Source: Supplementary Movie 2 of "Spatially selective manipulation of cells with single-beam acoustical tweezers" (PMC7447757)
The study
The authors build miniature transducers, spiral electrodes on a piezoelectric plate, that produce a focused acoustical vortex (a ring of high sound intensity around a quiet centre) inside a microscope chamber, and test what this field does to living human cells.

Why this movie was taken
It is part of the basic tests of the device on cells. Human breast cancer cells (MDA-MB-231, radius 7 ± 1 µm) are suspended in growth medium in a 38 µm high PDMS chamber on glass coated against adhesion. Single greyscale view, inverted microscope, ×20 objective, no fluorescent marker described; for the related figure the focus was deliberately set off to increase contrast. Four triangular marks on the tweezers' glass show the position of the vortex core. A motorised XY stage moves the chamber relative to the tweezers. Tweezer 1, driven at 47 MHz. Playback is accelerated 2 times; no clock or scale bar is visible in the frames supplied.

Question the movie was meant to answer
How do a cell at the vortex core and the other cells around it behave when the tweezers are used and the chamber is moved?

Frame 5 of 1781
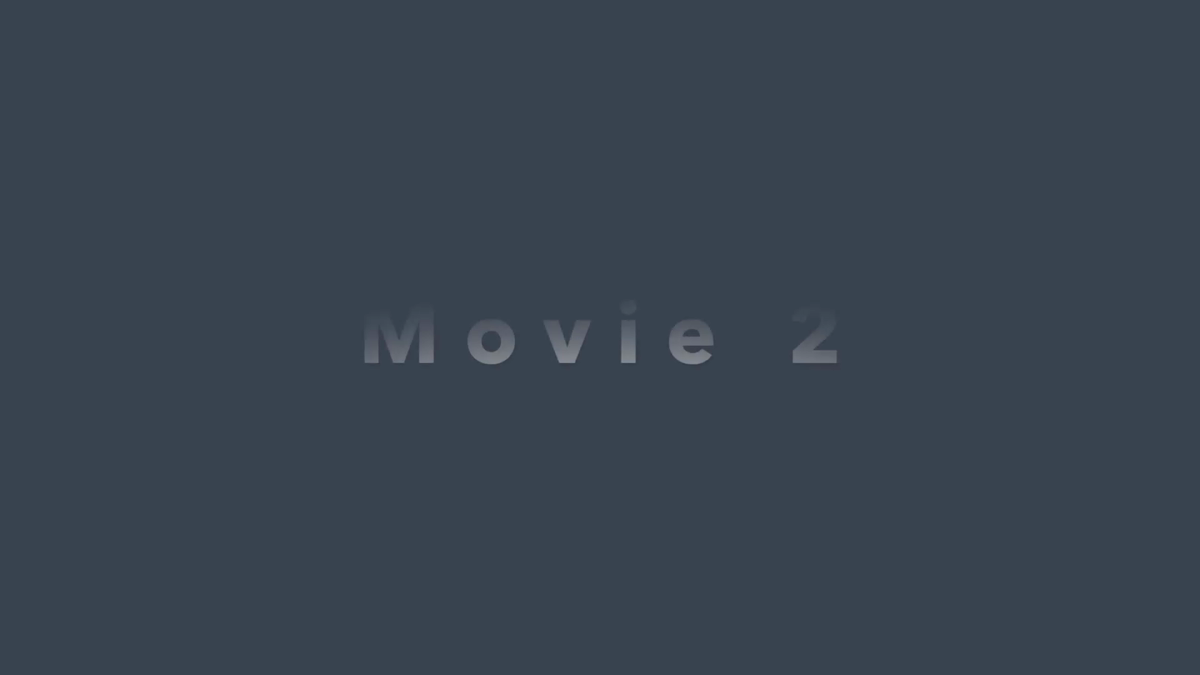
The system is a suspension of MDA-MB-231 cells, a human breast cancer line that normally grips its substrate through integrin adhesions and crawls. On glass coated against adhesion, detached cells of this type generally round up under the tension of their actomyosin cortex. Without a foothold they cannot crawl, so any rapid travel should come from outside forces: flow, stage motion or sound.

Sound can push a cell because its cytoplasm and nucleus are usually slightly denser and less compressible than the medium. Such bodies tend to be driven from intense sound toward quiet zones, so the vortex ring should act as a wall around a cell at its core, and could push away cells outside it. At 47 MHz the wavelength in watery medium is roughly 32 µm, about twice the 14 µm cell diameter, so the trap should be close to single-cell scale. The test is whether a cell at the core stays with the tweezers against viscous drag as the stage carries the chamber and its other cells past. Cells stuck to the glass would resist this.

No cells are visible yet: this frame holds only the title card, so their shape, spacing, adhesion and health, and whether the sound is on, remain unknown.

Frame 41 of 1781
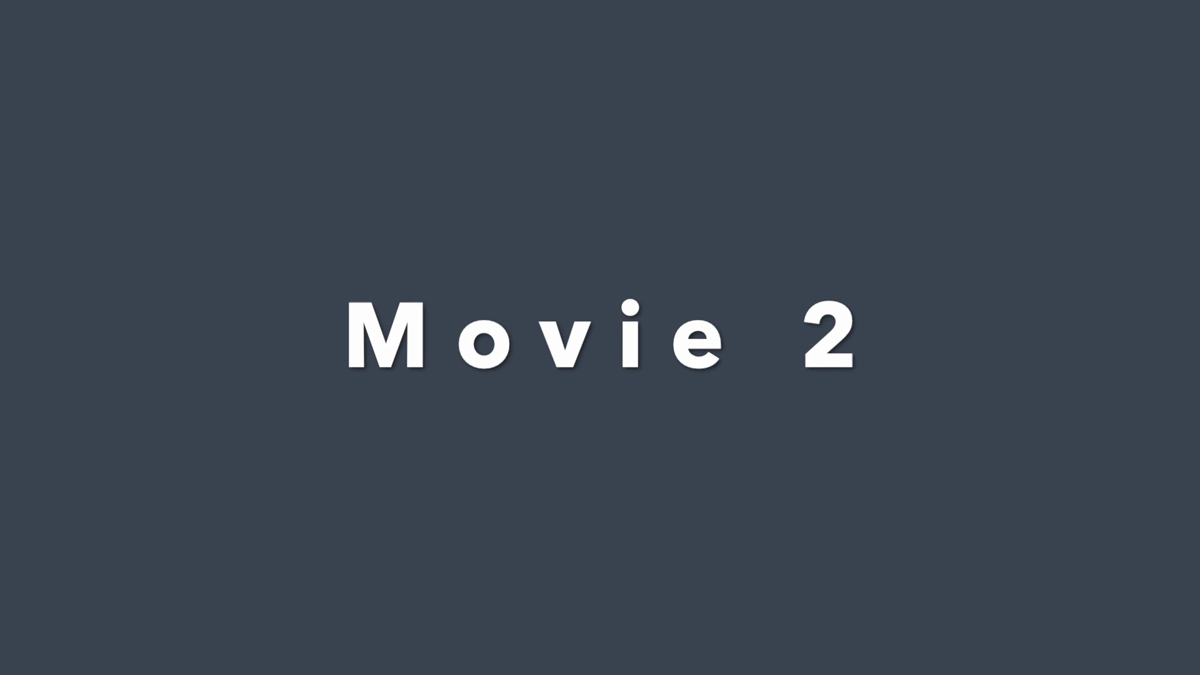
The cells still cannot be seen: the title card fills this whole interval, so the movie says nothing yet about how the MDA-MB-231 cells respond to sound or to stage motion.

When they appear, the triangular marks, which belong to the tweezers, will be the reference. A cell held by the vortex should stay at the point they indicate while free or stuck neighbours travel together with the chamber. If the core cell travels with its neighbours instead, either the sound is off or the trap is weaker than viscous drag and any adhesion. For a cell of 7 µm radius in watery medium, drag is roughly 13 pN at 100 µm/s, and probably more this close to the chamber walls.

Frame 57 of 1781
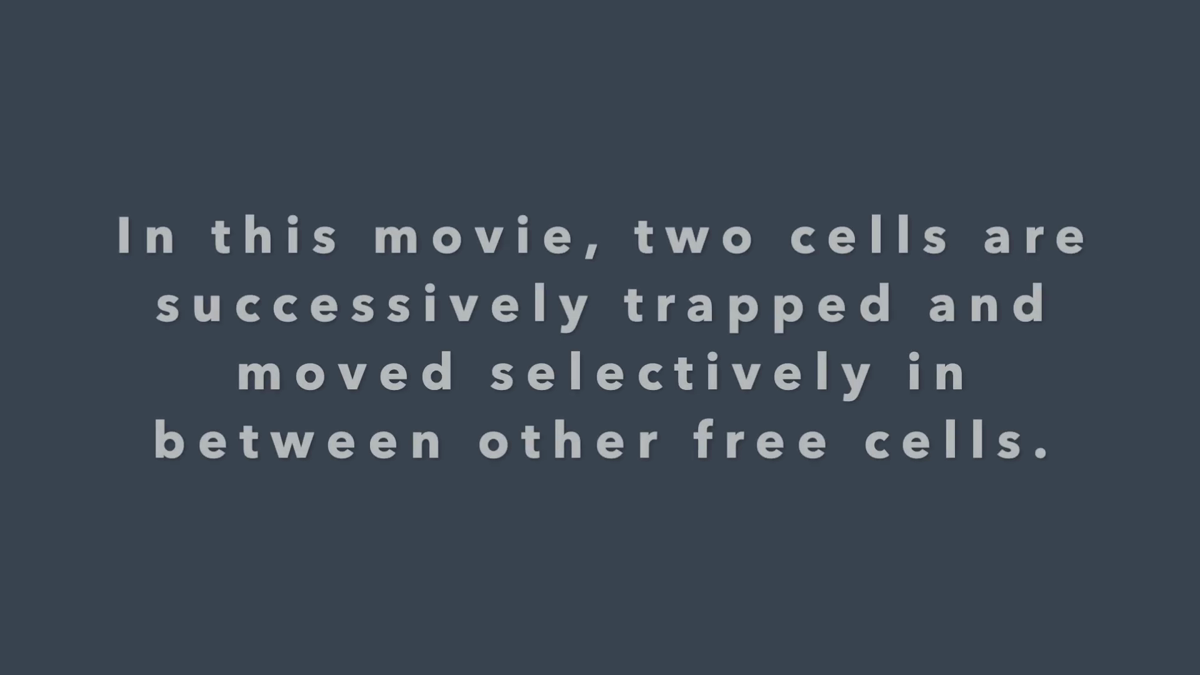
No cells are visible yet. A caption now gives the authors' own summary: two cells are trapped one after the other and moved selectively between other free cells. That is their claim, and this movie has not yet shown it.

It does sharpen what to look for. Trapping two cells in turn means the first must be let go, so once the sound stops it should travel with the chamber and its neighbours again. Doing the same with a second cell would make it less likely that the hold depends on one cell's unusual size, density or compressibility. Selectivity requires the sound to fade quickly outside the core, because weaker outer rings could also push or catch cells. "Free" neighbours should therefore keep their spacing as they pass, unless they come close to the ring. Keeping their spacing would not by itself prove they are free, since cells stuck to the glass would do the same.

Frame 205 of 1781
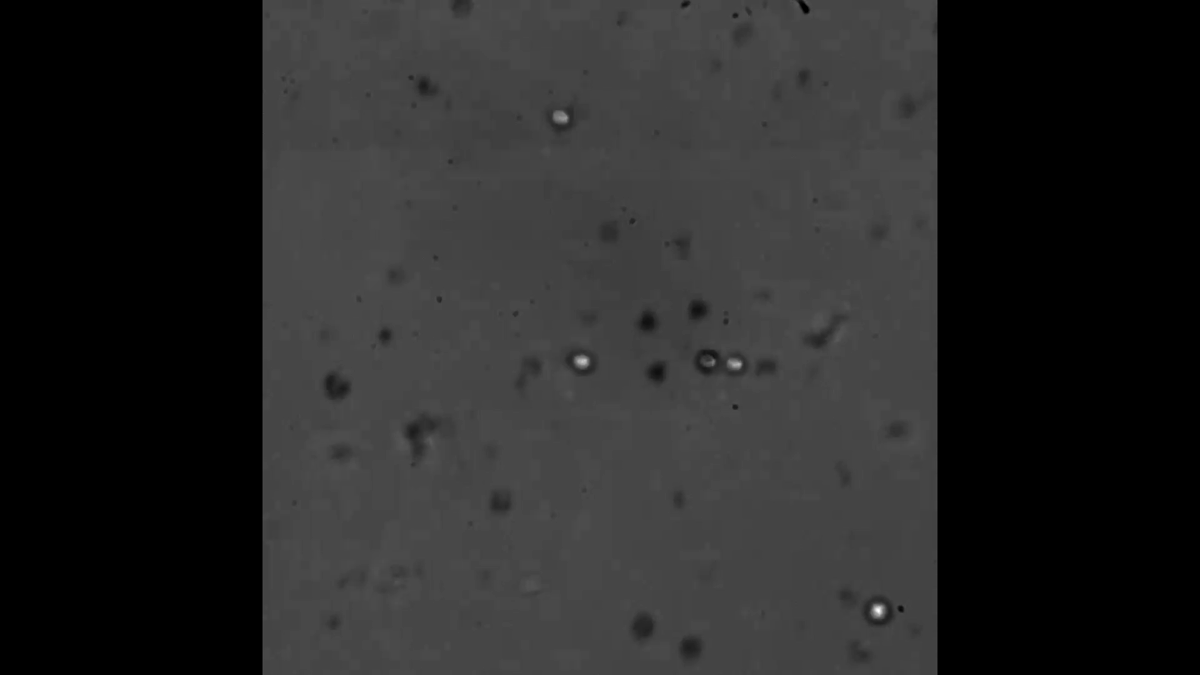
The MDA-MB-231 cells are now visible, rounded and sparse: about five compact, bright-centred bodies with dark rims and no spread edges or protrusions. This fits detached cells held round by cortical tension, although shape alone cannot exclude weak sticking to the glass. The brightness probably comes from each cell bending light like a small lens in the defocused view, so it does not report viability.

The tweezers' marks appear to be the cluster of dark spots near the middle: three are clear, and the fourth probably lies under a cell. No cell sits at the core they surround, so nothing is trapped there yet. That nearby cell, roughly one to two cell diameters from the core, looks darker, probably because the mark shades it, and it lies almost against a neighbour. Whether they adhere to each other is unknown; MDA-MB-231 cells generally lack E-cadherin, so a chance encounter is plausible.

One view cannot show motion or whether the sound is on. The blurred dark patches may be dirt on other glass surfaces; stage motion should tell.

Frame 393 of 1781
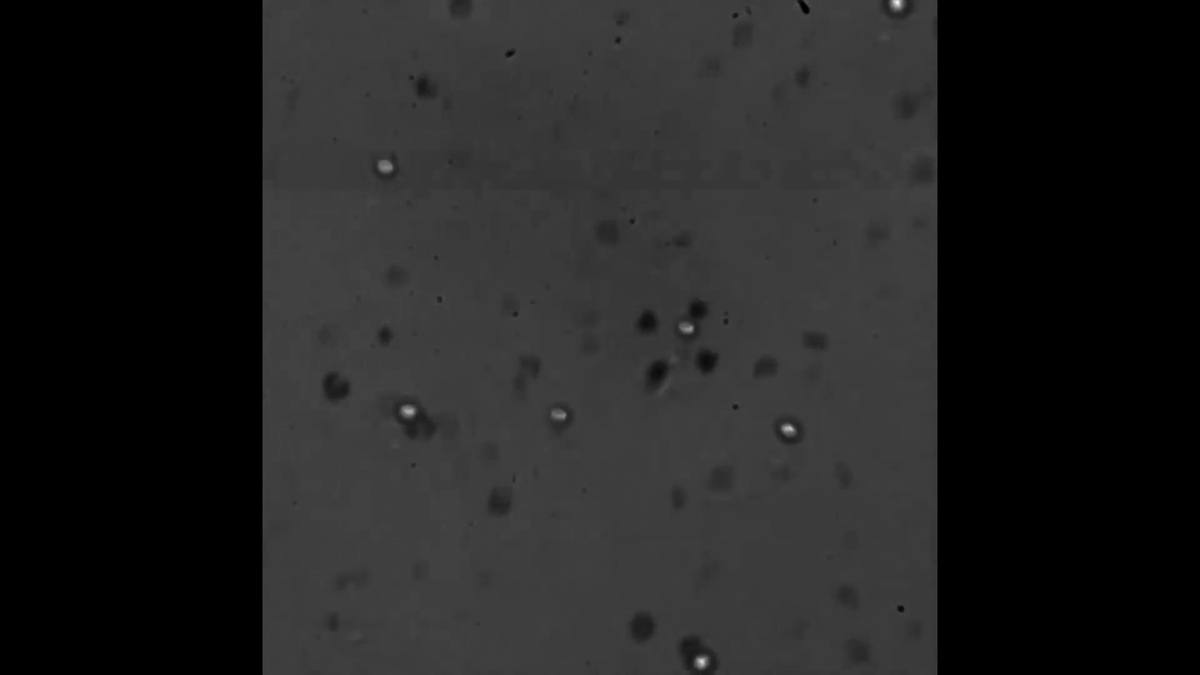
One cell is now held at the vortex core. While the chamber was almost still, the dark cell noted earlier slid about one cell diameter inward relative to its neighbours, to sit among the marks, and it stays there while the stage carries the others past. It brightened on leaving the fourth mark, now exposed, so shading had darkened it. An unattached cell cannot crawl this fast, and with the chamber at rest nothing was carrying it; acoustic radiation force probably pulled it in and now balances viscous drag. It leans toward the side to which the chamber drifts, as an elastic hold would allow.

The neighbour that almost touched it stayed behind, so any adhesion between them was weak. That neighbour was only about two and a half diameters from the core during capture, yet it was not drawn in and moved no more than about a fifth of a diameter. It is now about six diameters away. The free cells shifted by several diameters and kept their mutual spacing, so capture was selective, although they could still be stuck to the glass. Most blurred patches stayed with the marks, placing them outside the chamber. Release is not yet shown.

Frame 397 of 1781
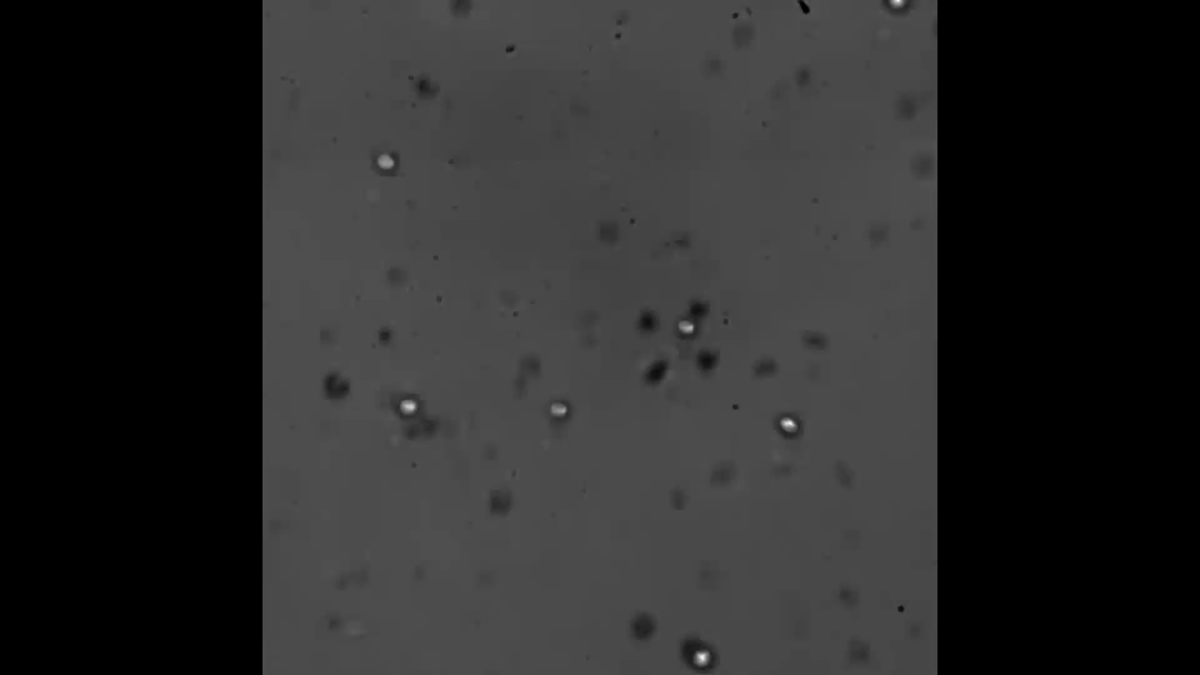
The trapped cell keeps its place at the vortex while the chamber continues to slide past. Its four free neighbours in full view, and the one partly cut off at the edge of the field, all shift together by roughly a quarter of a cell diameter. The held cell moves hardly at all against the marks, so radiation force is still balancing the drag of the passing medium.

The held cell sits slightly off the middle of the four marks, on the side toward which its neighbours are drifting. That is where drag would push it until the restoring force matched, but imperfect alignment between marks and vortex would look the same. If drag is the cause, the offset should shrink or reverse when the stage stops or turns.

The neighbours keep their spacing and none is near the ring, so this short step adds no new test of selectivity. All the cells remain round and compact, with no visible deformation or blebbing, though this contrast cannot report viability.

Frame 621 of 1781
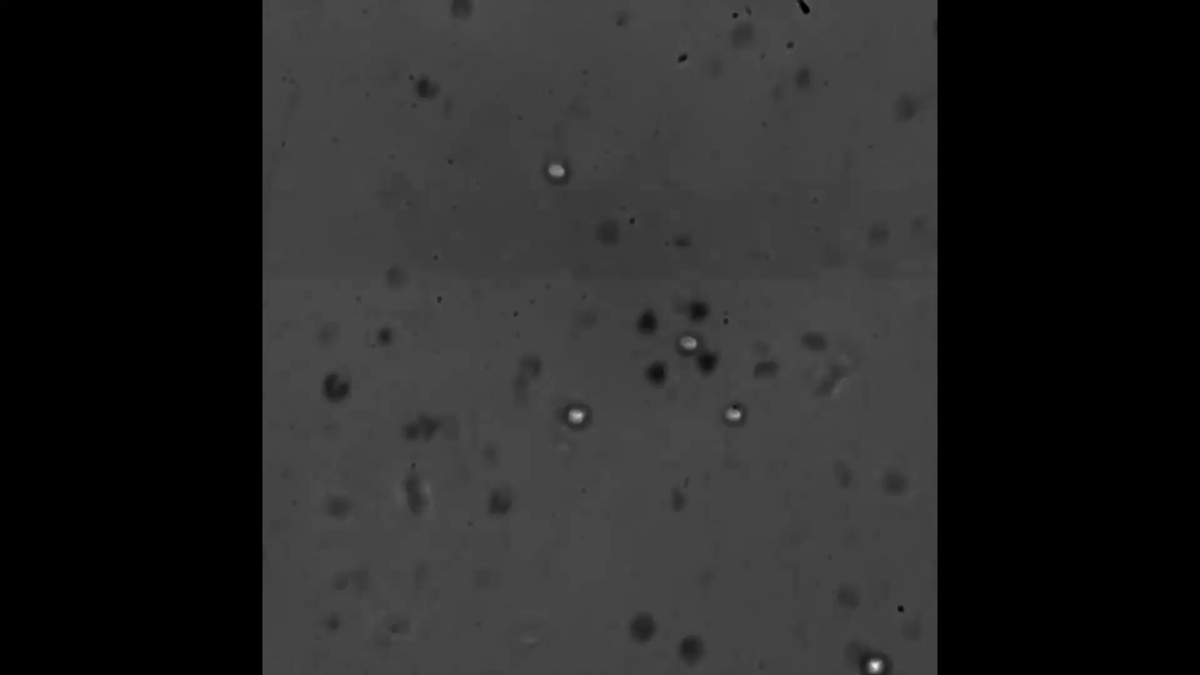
The vortex now steers its cell around and between free neighbours. The chamber's drift turns through about 180°, and relative to the chamber the trapped cell rounds one neighbour and passes through the gap between it and the next. The nearer neighbour comes within about two and a half cell diameters of the held cell, roughly one wavelength, without being captured, and keeps its place relative to patches on the chamber surface. The gap nevertheless widens by about 0.4 diameter, because the cell on its other side, about four diameters from the core, is displaced outward by roughly half a diameter relative to these patches and to the other cells. That cell is therefore not firmly stuck. Weak repulsion from the outer sound field is the likeliest cause; the nearer cell's failure to move may mean that it grips the glass more firmly.

The held cell's offset follows the drift, first to one side, then sideways, then back past the middle, by about one diameter in total. This supports drag as the cause of the earlier offset: the cell settles where the trap's restoring force balances viscous drag. A constant sideways offset of about half a diameter remains, probably imperfect alignment of vortex and marks. All cells stay round, and no release is visible.

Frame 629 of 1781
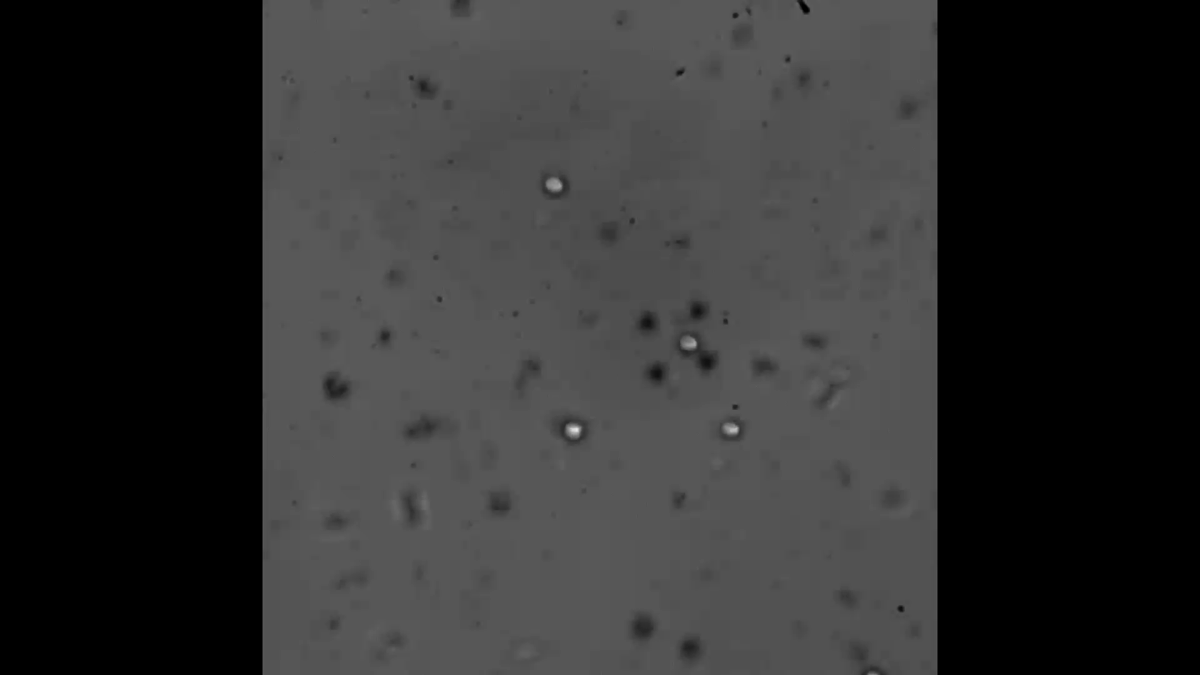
The trap holds its cell steady while the chamber carries the other cells away, so the radiation force still balances viscous drag. The held cell shows no measurable shift against the marks. The three neighbours fully in view move together by about two-thirds of a cell diameter, and the one at the edge of the field is now mostly out of view. Because the held cell keeps the same offset as the drift continues in the same direction, it is probably at a drag-balanced equilibrium rather than slowly escaping.

Its distance to the nearer neighbour grows, and the gap between the two neighbours it passed stays about a third of a diameter wider than it first was, neither growing nor closing within this short interval. The displaced cell is thus no longer being pushed further as the core recedes, but has not yet returned. A small speck that also drifts with the chamber moves in step with these cells, so no acoustic streaming is detectable at their distance, although cells stuck to the glass would look the same.

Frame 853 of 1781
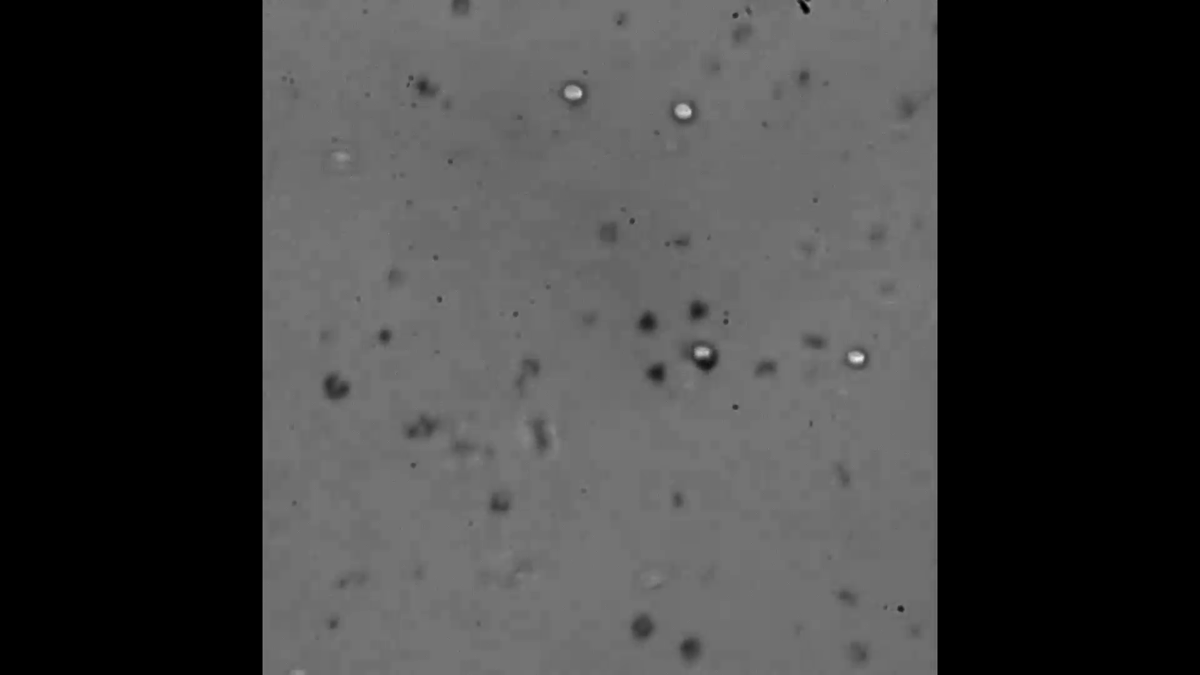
The first cell has been released, and the cell now beside the core is a different one: the former neighbour that bordered both gaps the first cell was steered through. The trap first carried its cell, relative to the chamber, through the gap between this neighbour and another to a spot about five diameters beyond the latter. The chamber then reversed sharply, and the held cell left the core with its neighbours, matching their motion from the very start with no detectable lag, and it keeps its new spacing from them. The sound was probably switched off: a cell dragged out of an active trap should lag while it climbed out, and the first part of this motion was hardly faster than drifts it had resisted before.

The core then stood empty. The replacement lies against one mark, roughly a diameter from the centre. It arrived in step with the others, its distances to them unchanged, so stage motion delivered it and capture is not yet shown. If it stays behind when the chamber next moves, it was neither stuck to the glass nor immune to the trap. The released cell remains round, without visible blebs, though this cannot establish viability.

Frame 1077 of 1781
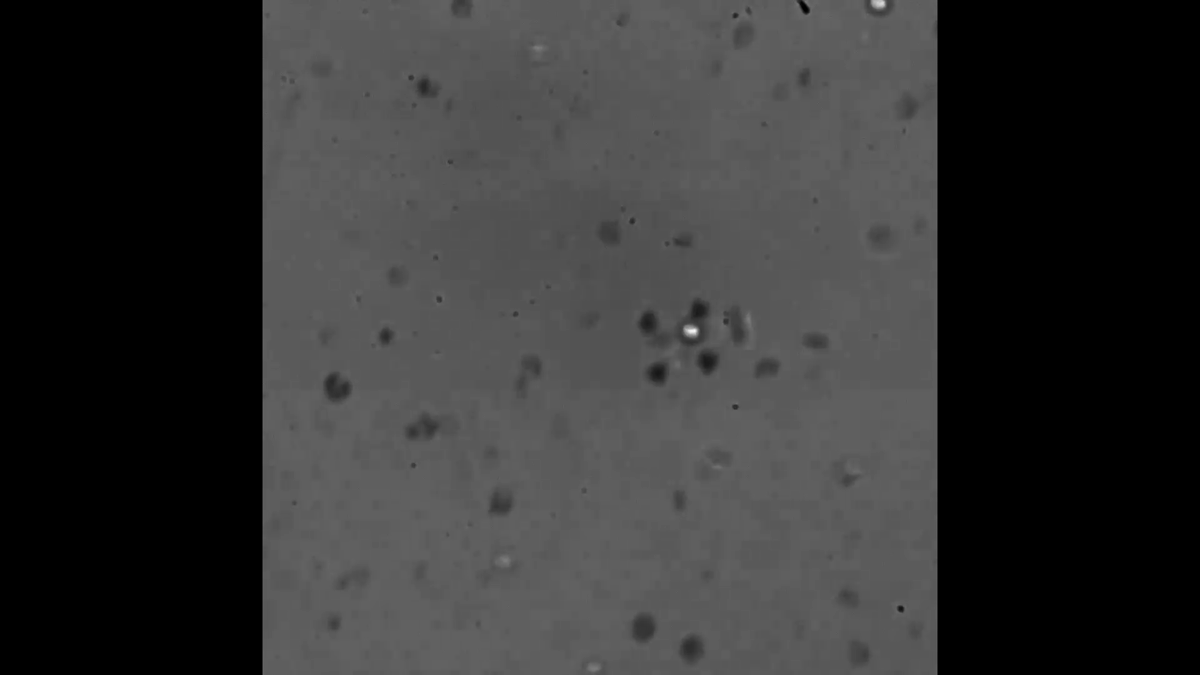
The trap captures the second cell, and the tweezers now carry it away from its former neighbours. With the chamber almost at rest, this cell is first drawn about a third of a diameter inward among the marks. As the chamber then drifts, it lags its neighbours by about half a diameter; when the chamber pauses, it moves inward again by about 0.4 diameter, against their direction, and stays while they leave the field. Inward moves with the chamber still rule out passive carriage and firm sticking to the glass, so acoustic radiation force probably pulled it in and now resists drag. Since this cell was one of those the first cell was steered around, at least that neighbour had been free to move.

The released cell, twelve or more diameters from the core, meanwhile slides nearly a diameter relative to two neighbours that keep their spacing, so it too is loose. The drift then turns sideways and stops. A former neighbour back at the field edge shows that the held cell has travelled about ten diameters relative to it. A translucent patch passes across the core without being caught, so it probably lies on a chamber surface.

With the chamber still, the held cell creeps about 0.4 diameter toward one mark, which drag cannot explain; a changing drive or a second stable position is possible. It remains compact, without visible blebs.

